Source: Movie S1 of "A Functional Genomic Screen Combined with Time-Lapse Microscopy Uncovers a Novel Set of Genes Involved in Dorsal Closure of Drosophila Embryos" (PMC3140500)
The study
The authors inject embryos with dsRNA to silence genes one by one and film them live, looking for genes that act in dorsal closure, the mid-embryogenesis process involving two epithelial sheets and a neighbouring tissue, the amnioserosa, in the dorsal opening between them.

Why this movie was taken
It introduces the marker line used for the screen. The embryo is not described as dsRNA-treated; genotype (from the matching figure) ZCL0423/+; 69B-Gal4/UAS-mCherry:Moe. Top panel: mCherry:Moe, the mCherry-tagged actin-binding domain of Moesin, driven in the epithelium by 69B-Gal4; it reports actin. Middle panel: ZCL0423 (printed as ZCL423), a protein-trap EGFP fusion. Bottom panel: merge, mCherry:Moe red, EGFP green. The same field is shown in all three. The printed clock runs from 0 to 105 min over 106 frames, so about 1 min per frame (inferred). No scale bar is visible; the view is presumably dorsal, but orientation is not stated for this movie.

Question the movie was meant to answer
Where is the ZCL0423 EGFP signal during dorsal closure, how does it compare with the actin marker, and does either change over time?

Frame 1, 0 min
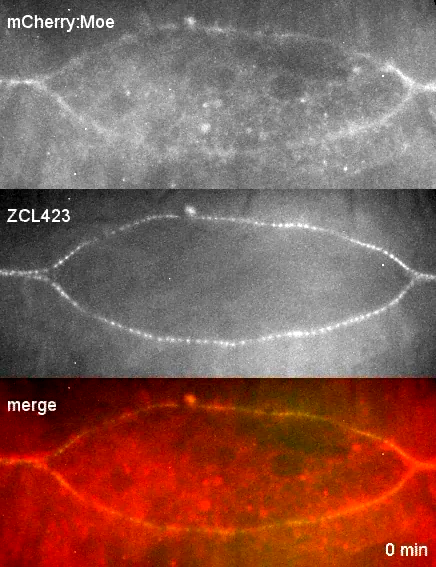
Dorsal closure seals the gap in the embryo's back. Two lateral epidermal sheets converge over the amnioserosa, a thin tissue whose cells contract apically and eventually leave the surface. From other work, amnioserosa contraction and tension in an actomyosin cable along the epidermal leading edge help draw the sheets together, while filopodia and lamellipodia match and zip opposing cells at the two corners (canthi). The movie asks where the ZCL0423 fusion sits in this machinery and whether it changes as the sheets meet. Other work places this trap in Zasp52, a PDZ-LIM protein associated with actin and α-actinin.

Closure is already under way: the opening is a smooth eye shape with a canthus at each end, and a short line of both markers beyond each canthus suggests newly joined epidermis. The smoothly bowed edges fit a tensed cable, though one frame cannot show force or movement.

ZCL0423 is concentrated at both leading edges as closely spaced dots, probably repeating with the cells, perhaps at their junctions; cell outlines are too faint to tell. mCherry:Moe follows the same edges, most strongly near the canthi, but is more continuous and diffuse. Its haze across the opening could be amnioserosa expression, out-of-focus signal or yolk autofluorescence.

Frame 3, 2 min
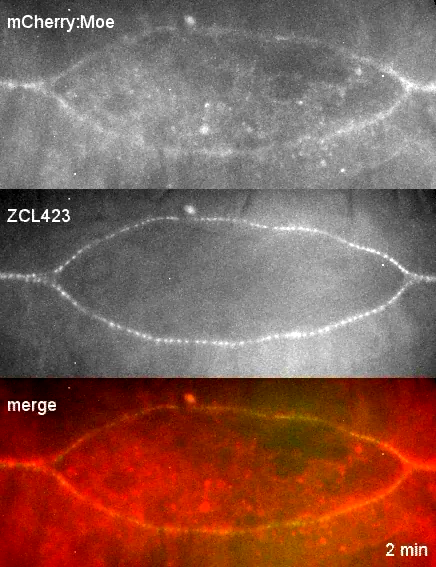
The epidermal sheets are closing mainly from the ends, as zippering would predict. Both canthi have moved inward and the dotted rows of ZCL0423 meet slightly nearer the middle, shortening the opening by roughly 2% in 2 min. The leading edges have also come slightly closer across the middle, but that change is small enough that tissue drift or a focus shift could contribute.

The ZCL0423 dots persist along both edges and continue into the seams beyond the canthi, so the protein is not lost immediately when opposing cells meet. This fits a stable assembly at the leading edge, possibly at cell junctions. One edge now undulates more near a canthus, perhaps because neighbouring cells pull or resist unequally, although that remains a guess.

mCherry:Moe stays strongest near the canthi and seams, where actin-rich protrusions would be expected, but none can be resolved. Amnioserosa contraction probably contributes too, though its cell outlines remain unclear.

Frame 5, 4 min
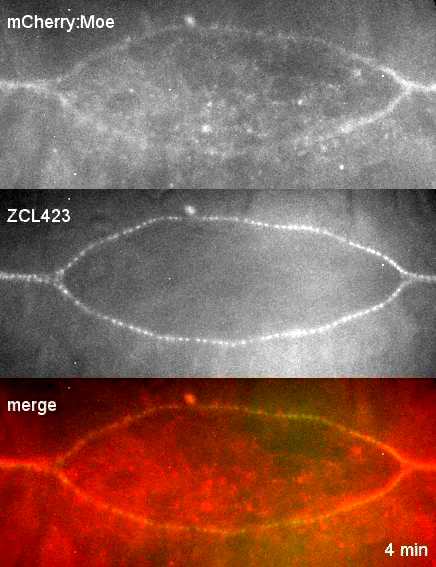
The epidermis is still sealing from its ends, but unequally. Over these 2 min one canthus advances about twice as far as the other, shortening the opening by another 2–3%, while the leading edges stay about the same distance apart at its widest part. So zippering is the clearer movement here; amnioserosa contraction may be setting the tension without yet producing net narrowing, and the slight mid-opening approach noted earlier did not continue.

The edges remain mechanically active: the undulating stretch flattens, while the opposite edge becomes more angular near its midpoint. Shifting pulls from amnioserosa cells, which pulse in other studies, could cause this, but the cells are not resolved.

Just behind the faster canthus, ZCL0423 dots still lie in two close rows, suggesting that newly apposed edges keep their own assemblies. The dots also stay distinct along the mid-edge where mCherry:Moe is now harder to follow, making ZCL0423 the sharper edge marker; focus or haze may explain the mCherry:Moe fading, so actin loss cannot be inferred.

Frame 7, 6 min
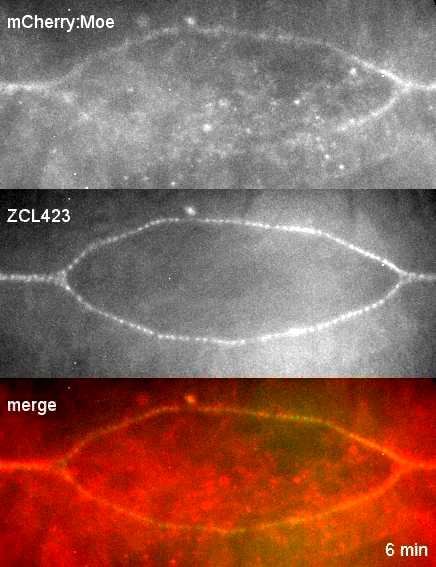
The epidermis keeps zipping shut and its two sheets now begin to draw together as well. The canthi advance by similar small steps, taking another 2–3% off the opening's length, so the unequal rates of the previous interval look temporary rather than a fixed difference between the ends. The opening also narrows by about 2–2.5%, with both leading edges moving inward along almost their whole length. Opposite edges moving toward each other cannot be simple drift, so this is probably the first net convergence, with amnioserosa contraction a likely but unseen cause.

The clearest local change is in one leading edge, where the curve leading to the canthus straightens and meets the flatter mid-edge at a sharper bend. A taut actomyosin cable held back locally by neighbouring amnioserosa or epidermal cells could do this, but neither force is visible.

ZCL0423 dots stay on both edges and in the seams. Behind one canthus the two rows now nearly merge, suggesting that opposing cells are pressing closer together. mCherry:Moe fades further along part of one edge where ZCL0423 persists; different mCherry:Moe puncta appearing in the opening make a focus change a likely contributor.

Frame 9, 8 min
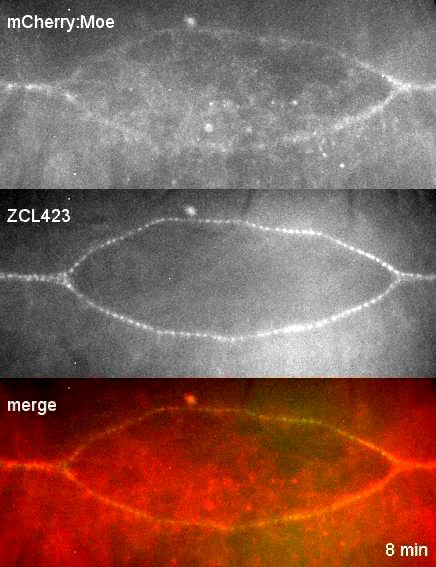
The epidermal sheets keep drawing together across the middle, a little faster than before, so closure clearly no longer rests on zippering alone. The opening narrows by about 3% at its widest, steadily over the 2 min, while the canthi take roughly another 2% off its length. One leading edge does most of this, moving inward along its central stretch as its bends soften; the opposite edge mostly holds its place but dips inward along one segment. Such uneven advance fits local amnioserosa contraction pulling on a tensed edge, though the pulling cells remain unresolved and a slight roll of the embryo could exaggerate one side's movement.

The ZCL0423 dots stay closely spaced through these shape changes, as expected if the assemblies are anchored in the edge cells and move with them. mCherry:Moe reappears along the advancing edge where it had been hard to follow, and weakens on part of the opposite edge. That exchange strengthens the case that the earlier fading was focus or tilt, not actin loss.

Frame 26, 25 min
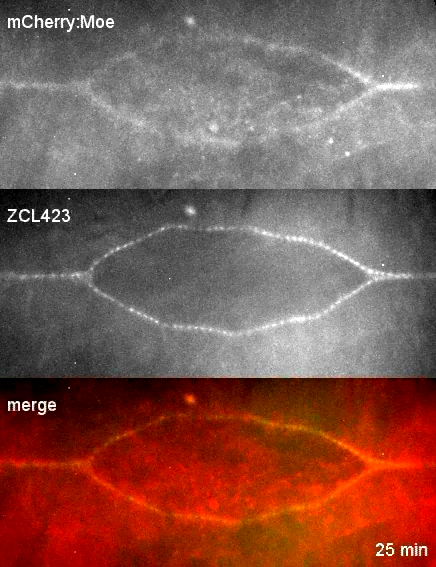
The epidermis now closes on two fronts at once, by zippering at both canthi and by the sheets converging across the middle. Over 17 min the canthi advance by similar distances, shortening the opening by about 15%, while its widest part narrows by about 11%. Both leading edges move inward by comparable amounts, so the one-sided advance noted at 8 min did not last. Sustained narrowing is too large for the drift suspected earlier and fits net amnioserosa contraction together with cable tension, though neither is measured here.

The edges look more polygonal, with straighter runs between bends and a persistent corner midway along one edge. Tension balanced against uneven local resistance could produce this.

ZCL0423 dots remain closely spaced on both edges, with no obvious loss as closure proceeds. Next to one canthus they converge into a seam where mCherry:Moe is now stronger, probably actin concentrated where opposing cells meet. Both markers weaken farther along that seam; this may be disassembly after joining, or tissue curving out of focus.

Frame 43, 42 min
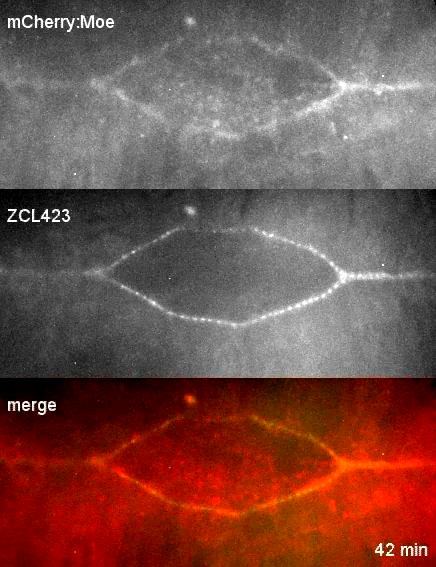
The epidermis keeps closing by zippering and convergence together, at a pace close to that of the previous 17 min: the opening loses about 16% of its length and 10% of its width. The work is unequal again. The canthus with the brighter seam advances roughly twice as far as the other, and one leading edge supplies most of the narrowing while the opposite one barely moves. Local differences in amnioserosa pull or sheet resistance could explain this, though slight embryo roll could exaggerate it.

The edges are now clearly angular. The corner midway along the advancing edge persists, suggesting a lasting local difference in cable tension or anchorage rather than a passing pulse.

ZCL0423 stays as regular dots along both edges and into the newly made seam, so its assemblies outlast first contact. mCherry:Moe also strengthens there and along the adjoining advancing edge, probably reflecting actin enrichment near the zippering front. Both markers fade in the seam behind the slower canthus, where disassembly and defocus remain indistinguishable.

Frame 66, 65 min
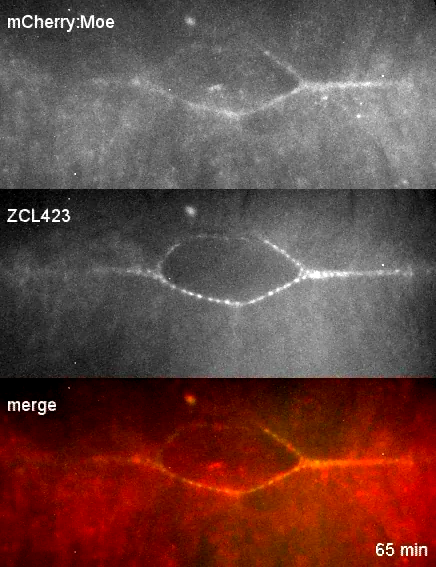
The epidermal sheets are closing faster, and convergence speeds up more than zippering. Over 23 min the opening loses about 40% of its length and nearly 30% of its width: it narrows about twice as fast as in the previous interval, while both canthi together cover between about a third and two thirds more ground per minute. The canthus with the dimmer seam now advances farther, so seam brightness does not predict speed. There the edges meet at a blunter angle, one of them rising steeply. As the gap shrinks, opposing cells lie nearer each other, which probably eases zippering.

One leading edge again supplies most of the narrowing and keeps its midpoint corner, now bent more sharply than at the start. A faint ZCL0423 streak runs from that corner into the epidermis, perhaps marking a segment boundary that anchors it, although fainter, roughly parallel streaks lie elsewhere in the same sheet without a corner.

ZCL0423 stays as distinct dots, even where mCherry:Moe is barely traceable, but is faint along the flat middle of the other edge. It is brightest where two rows converge just behind the other canthus and weakens farther along both seams, again consistent with gradual disassembly or defocus. A compact mCherry:Moe patch inside the opening could be contracting amnioserosa or material beneath it.

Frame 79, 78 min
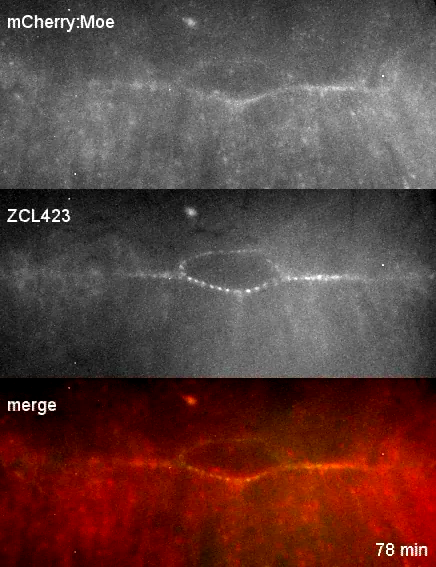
The epidermal sheets are now converging fast across the middle as well as zippering. In 13 min the opening loses about 30% of its length and 40% of its width, narrowing faster per minute than in the previous interval, while the canthi together advance slightly more slowly. Both canthi and both leading edges contribute about equally, so the earlier one-sidedness has gone. With little amnioserosa left exposed, resistance to closure may be falling, though neither its cells nor forces are visible.

The steep, straight stretch of one edge rounds off, but the opposite edge keeps its corner, with the ZCL0423 streak still running from it into the epidermis. That supports a lasting anchor or boundary there.

ZCL0423 remains in regular dots along the shrinking rim and just behind the canthi, brightest along one seam. Both markers sharpen and then dim within a few minutes, so their present faintness probably reflects focus. The mCherry:Moe patch now lies near the advancing edge and does not track with it, so it probably belongs to the amnioserosa or deeper material.

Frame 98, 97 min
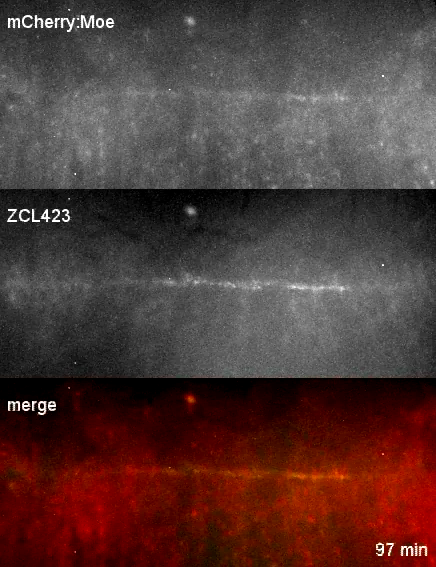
The epidermal sheets have now met along the whole gap, leaving a nearly straight seam. The last stretch sealed at least twice as fast, lengthwise, as the previous interval, partly because the edges did not only zip. At about 81–84 min they touched ahead of one canthus, pinching off a small pocket that closed by about 87 min while the main opening shrank. A tiny gap ringed by ZCL0423 dots lasted until about 91 min; none is resolvable from about 93 min. Small remaining amnioserosa and edges within protrusion range probably allowed this; neither is resolved, and internalisation of the amnioserosa is presumed.

ZCL0423 outlasts contact. In the newly joined stretch its dots are less regular and scatter off the line, most clearly where the pocket closed. In other embryos, fused cells shift from face-to-face to interlocking contacts (PMC6469929), which may be starting here. The older bright seam keeps its signal 19 min on, whereas ZCL0423 has dimmed farther out at both ends, favouring slow disassembly after joining, though defocus could contribute. mCherry:Moe is fainter along the same seam but fluctuates with focus, so actin loss is unproven.

The ZCL0423 streak remains after its corner has gone, so it is probably a standing feature of that sheet rather than a product of the bend.

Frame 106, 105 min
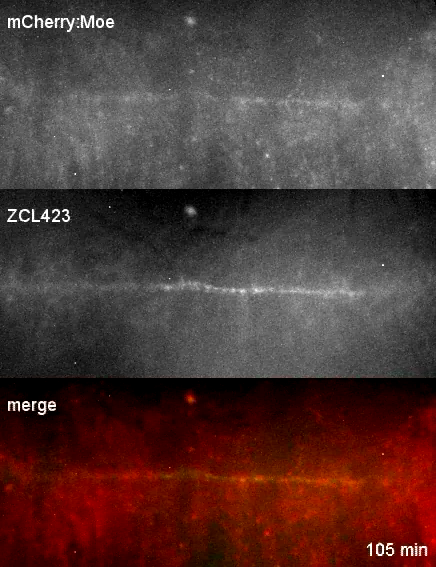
The epidermis stays sealed and its seam looks more even; no opening returns. In the newly joined middle, ZCL0423 dots form a narrower, more continuous line than at 97 min. Most of that change appears within a minute, as the seam comes into sharper focus, so any real tightening of contacts between the two cell rows is slight; individual cells are still unresolved. The seam keeps a small bow and scattered dots where the edges pinched off a pocket during closure, as if that stretch joined less neatly.

ZCL0423 is also evening out along the seam. The older segment, brightest at 97 min, is now no brighter than the newer middle, although the middle is well in focus. This supports slow disassembly after joining, as reported for actin and myosin once fused cells interlock (PMC6469929), with local focus still a possible contributor. The outer end of that segment lies slightly farther out while the rest barely shifts, perhaps through seam relaxation or more of it coming into focus.

mCherry:Moe brightens sharply along the seam with ZCL0423 at 98 min, then both dim, so its faintness at 97 min was largely focus: actin remains there. Over the movie, ZCL0423 marks the leading edges, then persists at the seam for about 13 min after the last gap disappears.

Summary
Dorsal closure seals the back of the embryo as two epidermal sheets zip together at both canthi and converge over the amnioserosa. In other work, amnioserosa contraction, a tensed actomyosin cable along the leading edge and epidermal protrusions share this task; forces, protrusions and amnioserosa cells are not resolved here.

Zippering was the clearest movement for the first 4 min; net convergence was measurable by 6 min and plain by 25 min, when the opening had lost over a fifth of its length and about 15% of its width. By 78 min it had lost about 70% of its length and two thirds of its width, with convergence roughly doubling its pace after 42 min. The canthi and edges took turns leading, while the smoothly bowed edges became angular. The last stretch closed much faster, and not only by zippering: at 81–84 min the edges met ahead of one canthus, pinching off a small pocket that soon closed. A tiny gap lasted to about 91 min. By 105 min the seam was more even, though much of its apparent tightening was focus.

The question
ZCL0423 concentrates in closely spaced dots along both epidermal leading edges (0, 6, 25 and 78 min), then marks the seam after contact (97 and 105 min). mCherry:Moe follows the same edges and seam but is more continuous, hazier and strongest near the canthi and fresh seams. ZCL0423 is therefore the sharper edge marker. It persists throughout closure, becomes less regular at contact and dims in older seam.

The movie answers location and comparison clearly, but change only partly. Focus shifts make brightness unreliable, especially for mCherry:Moe. Junctional placement of the dots is not resolved here, though this trap labels junctions within actomyosin cables in other work (PMC10112930).

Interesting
1. One leading edge keeps a midpoint corner, which sharpens from about 15 to 30 degrees by 65 min, until it meets the other sheet; a faint ZCL0423 streak runs from it into the epidermis and outlasts it. It could be a segment boundary anchoring the edge, but fainter parallel streaks lie nearby without corners. Low confidence; label Engrailed cells and laser-cut the streak.

2. Each edge falls from about 50 dots to about 10 by 78 min while dot spacing holds or widens slightly. If dots mark edge cells, the rim shortens mainly by handing cells to the seam, not by squeezing them along the edge. The opening also stays two to three times as long as wide, so zippering and convergence may be coupled. Fair confidence in the counts, low in the coupling; block zippering at one canthus and measure edge speed.

3. Seam signal fades late. Beside one canthus, ZCL0423 falls by nearly half between 25 and 36 min, while mCherry:Moe holds until about 36 min and then halves by 42 min; at the other end the order is not the same. In other embryos actin and myosin clear as fused cells interlock, about 15 min after contact (PMC6469929), so delayed disassembly is plausible. Moderate confidence for the fading, low for its cause: bleaching alone looks too small, but defocus could contribute. Use z-stacks with a membrane reference and photobleaching recovery in young and old seam.

